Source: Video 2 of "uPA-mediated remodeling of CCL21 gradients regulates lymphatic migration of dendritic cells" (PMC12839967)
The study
The authors examine how dendritic cells (DCs) travel from mouse skin through lymphatic vessels to draining lymph nodes, and how different forms of the chemokine CCL21 bear on this, in resting and inflamed skin.

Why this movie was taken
It films endogenous DCs in living, inflamed tissue; a companion movie shows uninflamed ear skin. Intravital microscopy of the ear skin of an anaesthetised Prox1-mOrange YFP-CD11c mouse. Inflammation is a contact hypersensitivity response: mice are sensitised to oxazolone on the belly and footpads, then challenged with it on the ear 5 to 6 days later. Green (YFP, CD11c reporter): DCs. Red (mOrange, Prox1 reporter): lymphatic vessels. Single panel, made from 3D reconstructions of z-stacks, 10× objective, one stack every 30 s. The printed clock runs from 0:00:00 to about 0:39:30 in the last usable frame (the caption gives a 60 min recording). Scale bar 100 µm.

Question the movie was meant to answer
Where are DCs relative to the lymphatic vessels in inflamed skin, and how, if at all, do they move over time?

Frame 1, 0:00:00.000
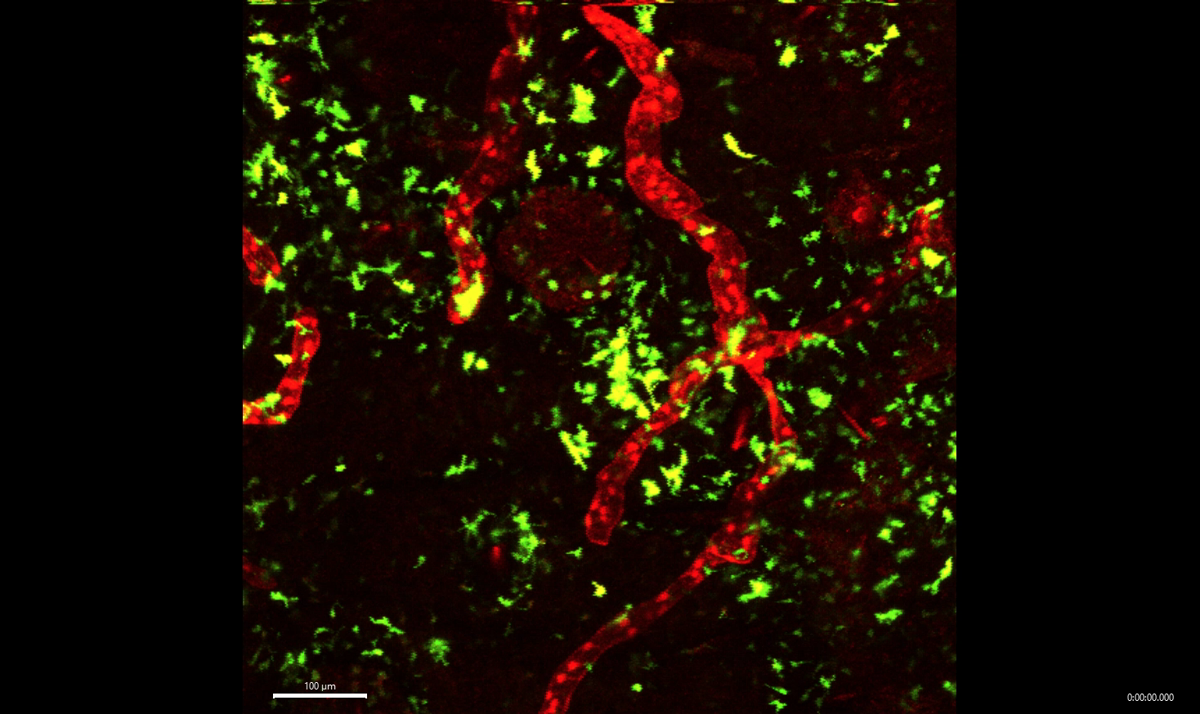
The system is the exit route by which dendritic cells (DCs) leave inflamed ear skin. The Prox1 reporter marks lymphatic endothelial cells, whose brighter nuclei stud the walls of branching capillaries. At least four of these end blindly in the tissue, as expected of initial lymphatics. From other work, these endothelial cells make CCL21, part of which stays bound to matrix and cell surfaces while part is soluble. Activated DCs sense it through CCR7, approach the capillary, squeeze through gaps between its endothelial cells, and crawl inside before flow in collecting vessels carries them to the lymph node. Oxazolone challenge should mobilise this traffic, and the movie tests whether the DCs head for vessels, enter them or travel along them.

At the start, CD11c-YFP cells are plentiful but uneven. Many lie in the interstitium, some branched and some compact, and a dense cluster sits beside the vessel branch point. Others overlap the capillaries, including a large mass at the upper blind end that probably contains several DCs. Near the tip of the blind-ended capillary at the tissue's far side, one slender DC straddles the wall, part outside and part over the vessel, as a cell caught in mid-entry would. Cells overlapping vessels may be inside the lumen or lying against the wall, since the reconstruction compresses depth. Signal in both channels does not settle it, because cells far from vessels show it too. One frame cannot reveal movement, and CD11c can also label some macrophages.

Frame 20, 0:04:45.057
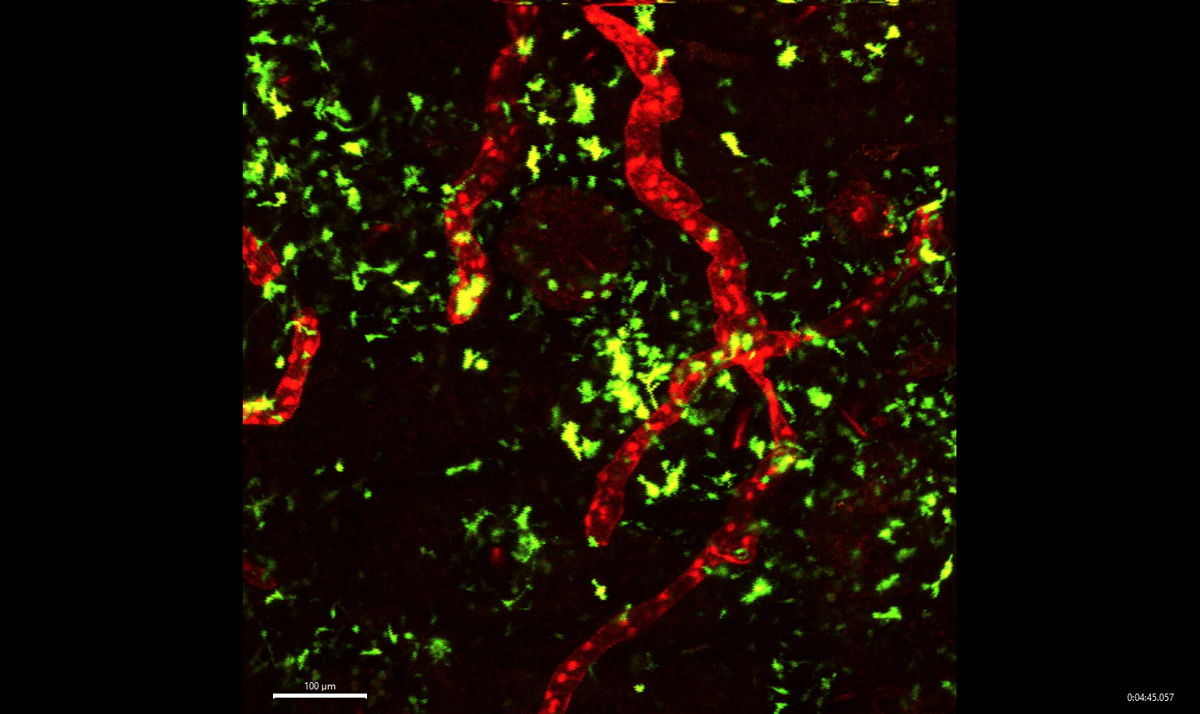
A DC travels from the interstitium to a lymphatic over these first minutes, while most others remodel in place. It starts clear of the lower blind-ended branch, reaches the tip within about two minutes, and moves its body across the tip's outline by about 4:45. It covers roughly 20 µm, at about 4–5 µm/min. This is the homing step that CCR7 would be expected to drive, and the crossing looks like the beginning of entry, though flattened depth leaves climbing over the wall possible.

Elsewhere the dense interstitial cluster beside the branch point keeps its position and outline while its cells change shape, and most scattered cells stay near where they began. The capillaries hold still, so tissue drift explains none of this. At the far-side capillary the DC straddling the wall stays pinned where it crosses, with one end outside and its other end reaching farther across the vessel.

At the branch point, a broad patch of DC signal resolves into smaller compact bodies. A cell along the main capillary becomes rounder and shifts slightly, and the mass in the upper blind end reshapes but remains there. This fits active, actin-driven crawling rather than passive carriage by lymph. The chemokine is not visible, and the other cells share no direction.

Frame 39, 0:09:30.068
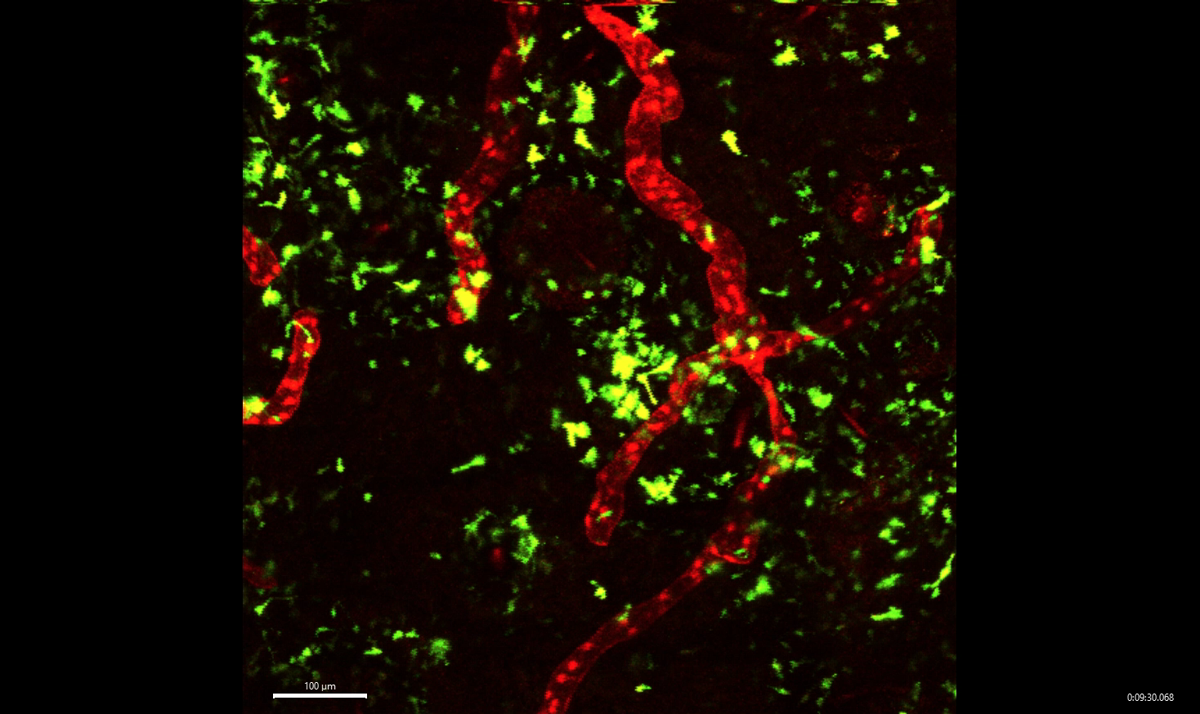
The DC that arrived at the lower blind tip now lies wholly within the capillary outline and crawls away from the tip, roughly 25–30 µm in under five minutes. It slides along the wall and then turns inward to the middle of the vessel. Having come from outside, it is a likely case of entry followed by crawling up the vessel, although the flattened depth cannot exclude a path over the outer wall.

At the far-side blind-ended capillary, the DC straddling the wall feeds itself inward. Its inner end swells and extends toward the opposite wall, joined by a thin strand to a narrow, fixed point at the wall, with a curved tail still outside. That hourglass shape suggests a cell squeezing through a small gap in the endothelium.

Elsewhere, the mass in the upper blind end partly separates into a large body and a smaller one farther from the tip, supporting the idea that it holds several DCs. At the branch point, two rounded cells move apart, and the main-capillary cell elongates with little net travel.

The dense interstitial cluster remains. Beside the lower branch, a compact DC has separated from a branched neighbour and lies between it and the vessel, while other branched cells just contract. Most interstitial DCs still go nowhere, so approach is a matter of individuals, perhaps cued by local CCL21, which is not imaged.

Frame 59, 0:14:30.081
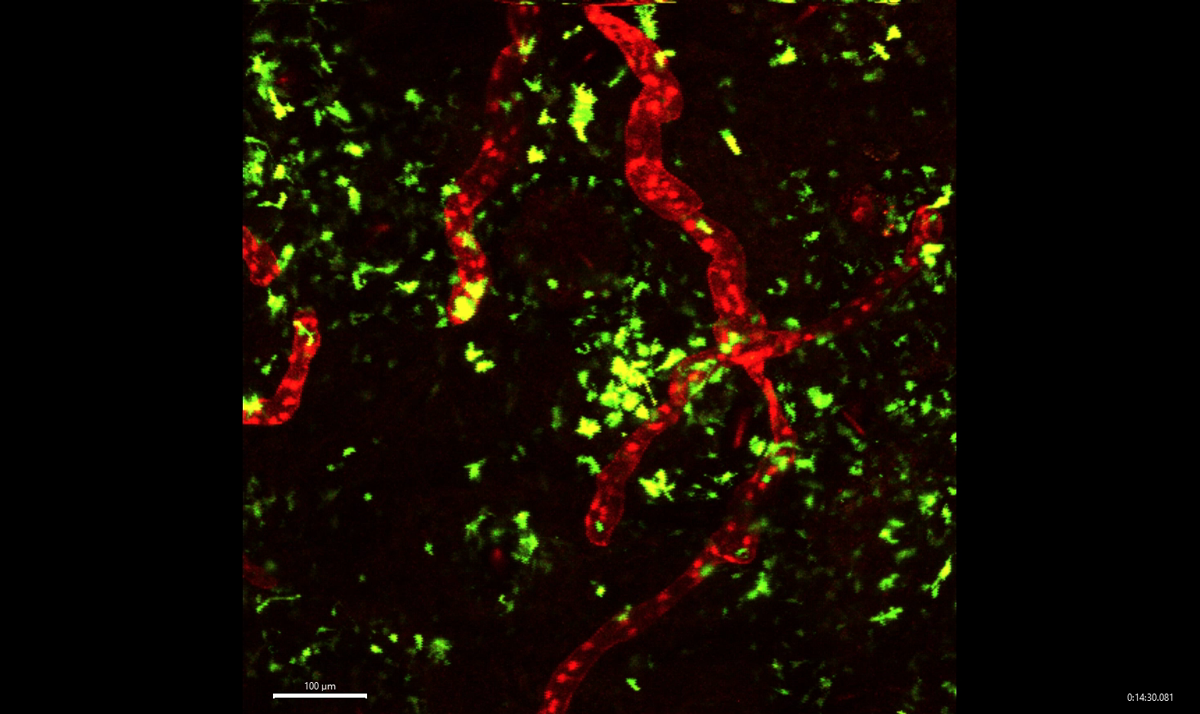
The straddling DC at the far-side capillary draws its tail in through the wall, so it appears to complete its entry. Between about 12 and 14 min the part left outside shortens and bunches at the crossing point, while the thin strand thickens inside the vessel outline. By 14:30 almost the whole cell lies within. Moving the front through first and pulling the rear after it is how DCs pass narrow endothelial gaps in other work, where entry sites include basement-membrane gaps near CCL21 deposits (PMC3856852).

A second DC makes contact from outside. The compact cell beside the lower blind-ended branch stretches toward the vessel and touches its wall with its leading end by about 13:30. An elongated cell at the edge of the dense cluster also points toward its wall.

DCs already over vessels mostly probe back and forth. The one in the lower blind end rounds up and slips about 10 µm back toward the tip. The two cells at the branch point draw together again, the small body in the upper blind end rejoins the larger mass, and the main-capillary cell creeps only about 10 µm away from the branch point. Elsewhere in the interstitium, an isolated long cell retracts into a compact form, with little displacement.

Such reversals fit actin-driven crawling under weak directional bias and argue against strong lymph flow. Oxazolone inflammation is known to reduce lymphatic drainage (PMC4050031).

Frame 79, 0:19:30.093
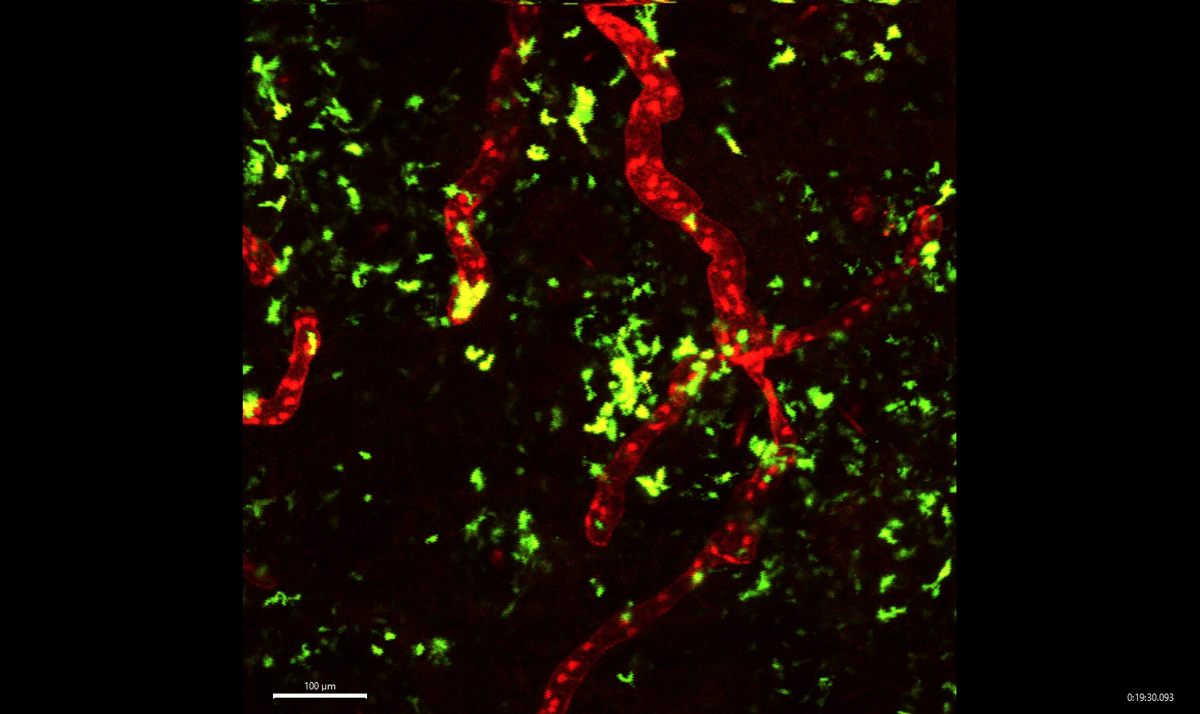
DCs are now crossing onto or into lymphatics at several places. In the far-side capillary, the DC that has just passed the wall pulls its last process away from the crossing point and gathers into a compact body along the opposite wall, about 15 µm farther from the tip. Having crossed, it starts down the vessel.

On the lower blind-ended branch, the DC touching the wall pushes its front over the vessel, so that by 19:30 about two fifths of it overlaps and the rest stays outside. Near the branch point, a small interstitial DC stretches a thin process to the narrow neck of that branch at about 17 min. By about 19 min its body lies within the outline there, so it too has probably entered.

Alongside it, the elongated cell at the cluster's edge advances along the wall toward the junction, while neighbouring stretched DCs gather into compact bodies over the capillary. The main-capillary cell rounds up and moves about 15 µm farther from the branch point, its second step the same way, while the cell in the lower blind tip barely moves.

Roughly 3 µm/min fits active crawling rather than carriage by flow. The cluster's core does not empty into the vessel, so proximity alone does not trigger mass departure. Entry by single cells at separate spots suggests local permissive sites; neither gaps nor CCL21 are imaged.

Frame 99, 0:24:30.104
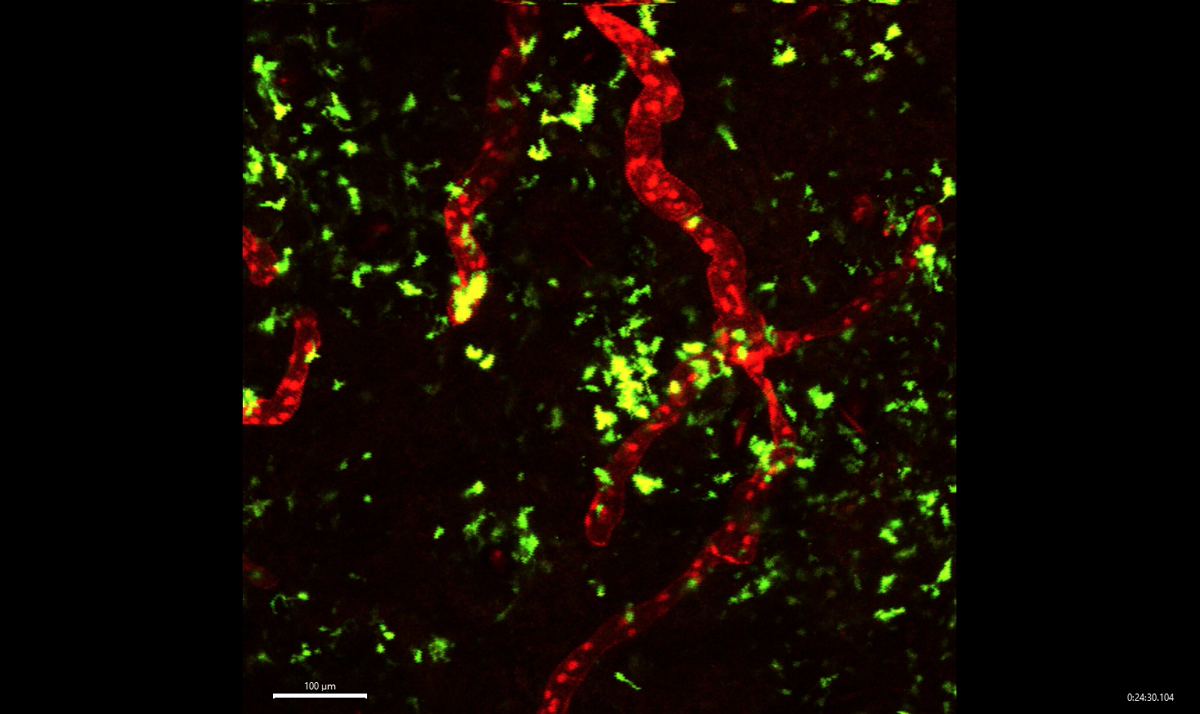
The DC on the wall of the lower blind-ended branch completes its crossing over this interval: it draws its rear over the edge, and by 24:30 nearly all of it lies within the vessel outline. About ten minutes have passed since its first contact, so passage of the wall is slow compared with the crawling on either side. Lying on top of the vessel cannot be excluded.

Around the branch point, DCs spread along the lymphatic in opposite directions, so no single downstream cue is dominating. Compact bodies advance over the junction, and signal appears on its far side. Meanwhile the small DC that probably entered at the neck seems to stretch back along the branch beside its neighbours. At about 22:45 a rounded cell pinches off there and moves roughly 25 µm toward the lower blind end. The two are probably the same cell, although it passes through the crowd. Neighbours parting ways on one vessel points to active crawling rather than lymph flow.

The main-capillary cell stalls, so its progress is intermittent. The DC in the far-side capillary creeps about 10 µm farther from its tip, and the signal in the lower blind tip shifts about 15 µm inward. The mass in the upper blind end only reshapes.

The interstitial cluster loosens into more distinct cells but stays put. Adhesion to patchy, vessel-bound CCL21 could produce such stop-and-go movement, though neither is visible.

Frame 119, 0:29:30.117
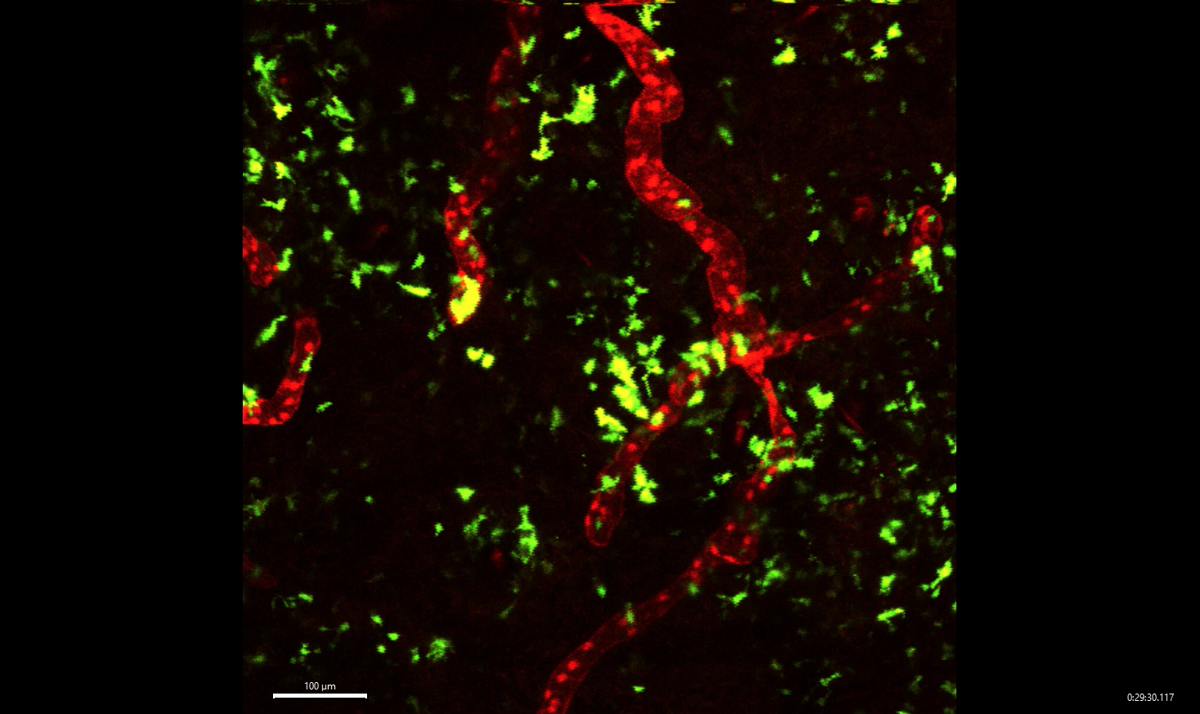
Another DC passes the lymphatic wall, this time on the main capillary just beyond the junction. It approaches as an elongated interstitial cell, touches the wall at about 28 min, and by 29:30 has its leading part over the endothelium and its tail still outside. Its angle across the edge suggests entry in progress, at a side wall rather than a blind tip.

DCs already on vessels keep crawling in opposite directions. The main-capillary cell resumes its stepwise progress, gaining about 20 µm away from the branch point, so its stall was a pause. On the blind-ended branch below the junction, the rounded cell moves to the opposite side and lingers, then from about 27 min travels roughly 30 µm toward the blind end, at up to 15 µm/min. That burst opposes the drainage direction expected in a blind-ended branch, strengthening the case for active migration. The DC that crossed that branch's wall spreads across the vessel without leaving.

The two bodies on the junction draw together and stay, while other DCs gather just below it. The faint signal near the lower blind tip slips back about 15 µm, and the upper blind-end mass only compacts.

Several cells on the cluster's vessel-facing side elongate toward the wall, but the cluster stays put. Local CCL21 could mark where cells cross while leaving their later heading open; this movie does not report it.

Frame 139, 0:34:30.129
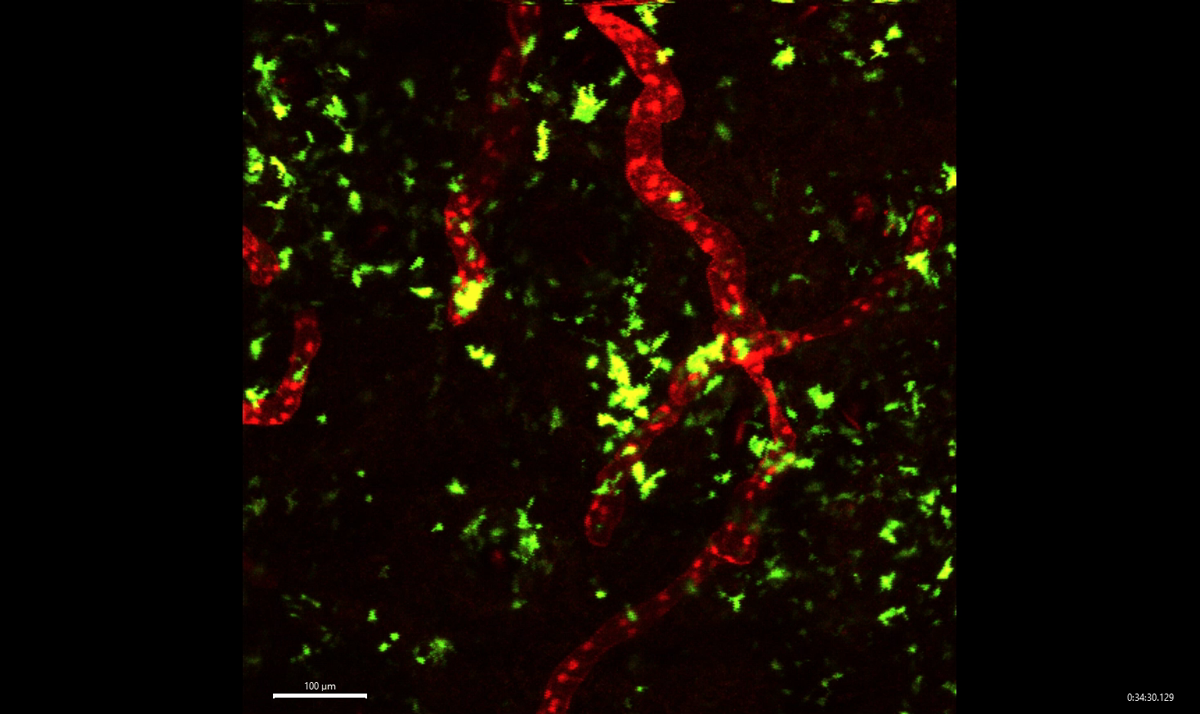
The DC crossing into the main capillary just beyond the junction draws its tail in and is wholly within the vessel outline by about 31 min, some three minutes after first touching the wall. It then rounds up and starts slowly toward the junction. It came from the interstitium, not from the crowd at the branch point, and its passage was faster than others seen here, so gaps or cues probably differ from site to site.

The rounded cell on the blind-ended branch repeats its fast run toward the blind end. It travels about 45 µm farther from the junction, covering some 25–30 µm by about 31 min (around 17 µm/min) and then slowing to a few µm/min. This second burst again opposes the expected drainage direction, so flow is unlikely to be moving it. The main-capillary cell meanwhile gains about 10 µm the other way.

The crowd packs into a nearly continuous band along the vessel as the elongated DC from the cluster's edge settles over the wall and merges with it. The band therefore seems to grow partly by recruitment. The upper blind-end mass draws back slightly from the very tip but stays.

The rest of the interstitial cluster stays put and its cells just change shape. Once on or in a vessel, DCs can make directed runs without sharing one heading, perhaps through local adhesion or vessel-bound CCL21; the lumen–wall ambiguity remains.

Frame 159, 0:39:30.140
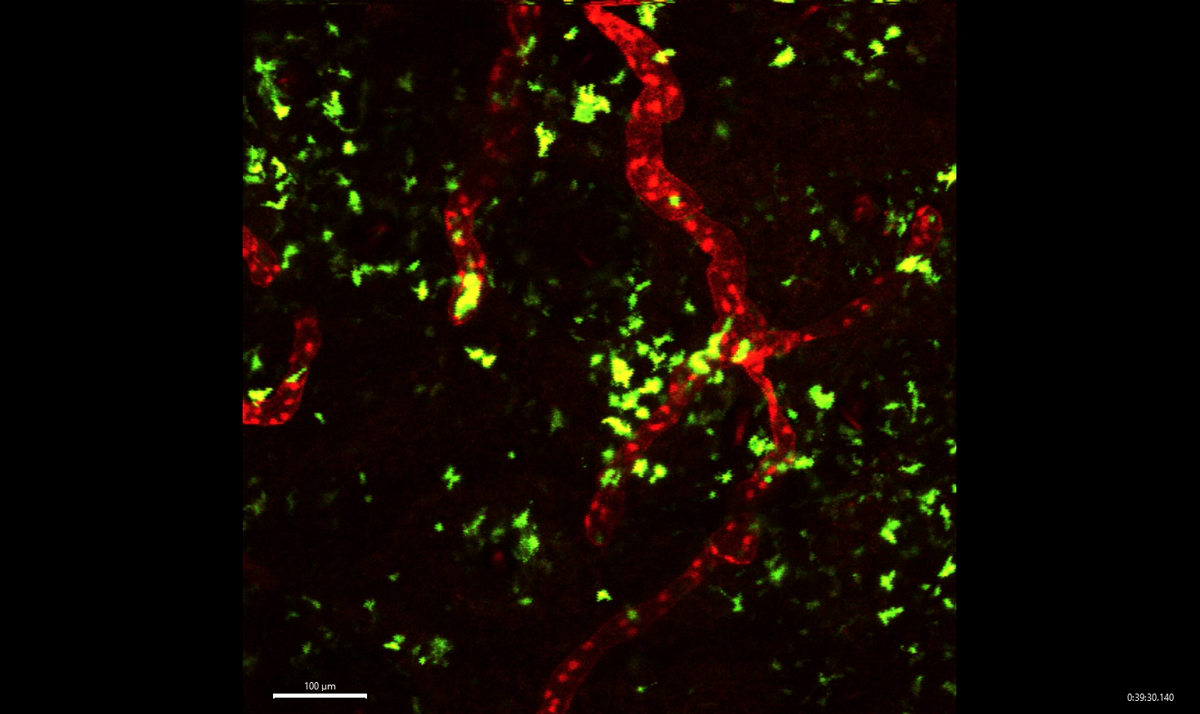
DCs on the lymphatic now meet one another from opposite directions. The small DC that entered the main capillary crawls about 15–20 µm to the junction, lengthens, and touches the front of the DC band at about 38 min. The stretched form joining the band to the main capillary is therefore mainly this cell, coming down, rather than the band pushing out. The band tightens at the top of the blind-ended branch and its rear thins.

The rounded cell pauses until about 37:30, then makes a third run toward the blind end. It elongates and covers about 25 µm in 1.5 min, before stopping against the DC that crossed the wall there earlier, where their signals join. Three bursts the same way, against the expected drainage, show persistent active migration that ends at a neighbour.

The main-capillary cell stalls, again arguing against steady carriage by lymph. In the upper blind end, the DC mass lengthens along the vessel axis and fits within its outline. That suggests confinement in the lumen, though alignment on the wall could look similar.

The interstitial cluster breaks into rounder bodies but stays beside the vessel. Over these 40 minutes, single DCs come up to lymphatics and appear to enter, then crawl intermittently in both directions, without visible mass exit; local adhesion or bound CCL21 may contribute, but neither is imaged.

